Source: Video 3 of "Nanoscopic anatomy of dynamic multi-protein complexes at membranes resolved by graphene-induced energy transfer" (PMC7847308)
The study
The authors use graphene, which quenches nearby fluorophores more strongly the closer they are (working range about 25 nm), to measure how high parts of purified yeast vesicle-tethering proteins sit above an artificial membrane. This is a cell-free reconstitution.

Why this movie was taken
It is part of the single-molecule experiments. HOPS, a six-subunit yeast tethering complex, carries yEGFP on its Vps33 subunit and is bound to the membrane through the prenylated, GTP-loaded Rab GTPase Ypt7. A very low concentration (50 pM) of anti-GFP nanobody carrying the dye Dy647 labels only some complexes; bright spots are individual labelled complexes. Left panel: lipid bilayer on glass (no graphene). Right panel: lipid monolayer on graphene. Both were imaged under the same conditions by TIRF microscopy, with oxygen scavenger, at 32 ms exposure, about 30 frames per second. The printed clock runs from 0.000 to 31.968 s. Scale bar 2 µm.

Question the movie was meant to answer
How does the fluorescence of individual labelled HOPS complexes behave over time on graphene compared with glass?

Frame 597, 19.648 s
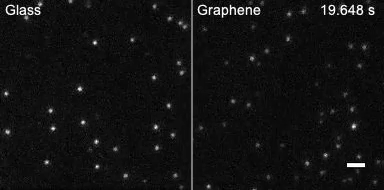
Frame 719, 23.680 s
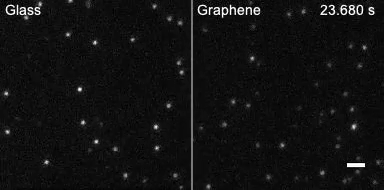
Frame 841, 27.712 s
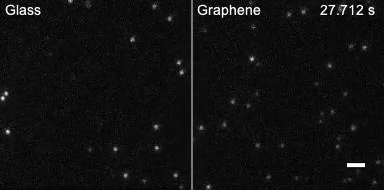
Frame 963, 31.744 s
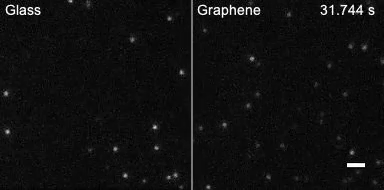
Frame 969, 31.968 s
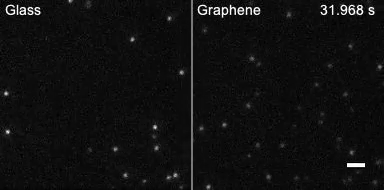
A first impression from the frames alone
A graphene complex gains brightness, then moves and stops while remaining bright. Seen in the notes and sheets: it flickers at one site, roughly doubles near 30.1 s, moves about 0.9 µm by 30.4 s and is fixed there at 31.0-32.0 s. The gain comes before the motion, so a brighter destination alone does not explain it. Inference: loss of one of two Rab contacts could raise Vps33 and then free the complex to diffuse. This would be a direct view of the change from two-point to one-point binding. It is a single case, and dye flicker followed by an unrelated move is possible. A spot near this site at 27.3 s suggests a longer history worth tracing.

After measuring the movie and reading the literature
Flickering tethering complex hops while bright
One labelled tethering complex on graphene flickers and makes about five sudden sideways hops; it brightened before three of them but usually brightens without hopping, so a loosened membrane contact is not shown.

What could not be tested comes first: there is one clean mover on graphene among about 108 tracked segments, half the frames are not decoded, and no HOPS mutant lacking a Ypt7 contact was filmed. No cause is therefore shown.

HOPS is a tethering complex held on the membrane by the Rab protein Ypt7. On graphene a dye on its Vps33 end brightens when that end rises. The reader saw one complex brighten, move and stop, and suggested loss of one of two Rab contacts.

The sequence is real. The spot flickers at one site, reads 130 at frame 913 against 47 at 911 while not displaced, is caught between sites at 915-919, and is fixed 0.98 µm away from 921 at 123 ± 12. The new site was dark before and the old one dark after. Drift is small.

The interpretation is not supported. The gain is one sample, and the spot brightened similarly at 827-837, 875 and 879-881 without moving. Of about nine brightening episodes, one is followed by a hop within five samples. Followed from frame 1, the molecule makes about five hops. Three of five came after a rise of at least 1.3-fold, against a base rate of 20% in this molecule, and two did not; time-shifted tests give p = 0.08 to 0.33. At the first hop brightness had dropped before the jump.

One association runs against my reading. The hops began from bright samples: 5 of 5 at amplitude 85 or more, 4 of 5 at 105 or more, with p between 0.012 and 0.15 depending on cut-off. These tests ignore that brightness persists in time; keeping that gives 0.02 to 0.03, or 0.16 without the stretch partly hidden by the scale bar. I put a true link between the high state and hopping at 18%. It would not identify Rab contacts as the cause. On glass, eight clean hops show no prior rise (0 of 8), so the sequence was not copied there; but glass cannot report height, so this decides nothing about mechanism.

The likeliest account, about 70%, is two ordinary processes in one molecule: the paper's switching between three brightness states and rare hopping in a monolayer it calls impaired in diffusion. The paper plots the switching. Hops were not found in the text or figures read, and its 150 nm linking radius would break such a track. The nearest other paper opened, PMC5056435, already tracks height and sideways motion together for a peptide over graphene oxide. A decisive test is to re-link the raw movies over a larger radius and ask, over many molecules, from which state hops begin.

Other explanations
1. High/open state is less firmly held sideways, so hops start from it. For: 4 or 5 of 5 hops from bright samples. Against: one molecule; p = 0.16 with correlation kept and the bar-affected stretch left out; other graphene molecules, bright ones included, almost never hop. About 18%.
2. Loss of one of two Ypt7 contacts raises Vps33 and then frees the complex (the reader's reading). For: order at 913. Against: no rise before 2 of 5 hops (near 343 and 417); at 323 brightness had already dropped, 160 to 87, before the jump; most brightenings lead nowhere; it stops again while bright; the paper infers binding through Vps39 only. Contact number was not measured. About 4%.
3. Local substrate (wrinkle, hole, bilayer patch) sets brightness. For: steady at the last site. Against: brightening at 913 precedes motion; similar levels at earlier sites. About 5%.
4. Dye flicker or orientation rather than height. For: not separable in one colour. Against: rare on glass. Compatible with the main explanation and not scored apart.
5. Bleach plus arrival. Against: intermediate positions and simultaneous emptying and filling. Under 1%.
Remainder: something else.

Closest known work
PMC7847308 (source, opened): same flicker, states and poor mobility on graphene; no hop-brightness analysis.
PMC5056435 (opened at passages): nearest other paper; single LL-37 peptides tracked sideways and in height by quenching over graphene oxide, with lateral range depending on depth. Same measurement idea; different molecule in a fluid bilayer.
PMC9592082 (opened at passages): HOPS structure with flexible Ypt7-binding ends and upright model; no single-molecule mobility in the passages read.
PMC10210061 (search result only).
Left as new: one HOPS complex whose hops can be set against its height-sensitive brightness; the link is unproven. No such report turned up in checks.

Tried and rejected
- My first report used 11 glass step detections from a check. Most change brightness strongly at the step (post/pre median 0.61), so they include bleaching of overlapping pairs; replaced by 8 curated glass hops.
- My first report understated the bright-state association; now given in full.
- A check graphene list: 8 detections, nearly all this molecule, one duplicated; its 0.375 is not used as a population figure.
- A check graphene curated list has 2 entries: the 323 hop of this molecule (so the method finds a known case) and one at 73 that dims to 0.35 and may be a different molecule. The 913 hop is missed there by the gap limit but found in a check (gap 4).
- The tracker first fell behind the bar at the last hop; re-seeded by hand in a check, so the 915-921 path is guided.
- Fit value 255 at frame 301 is a bar-edge artefact.
- Drift, and bleach plus arrival: rejected.
- Even frames are not available.

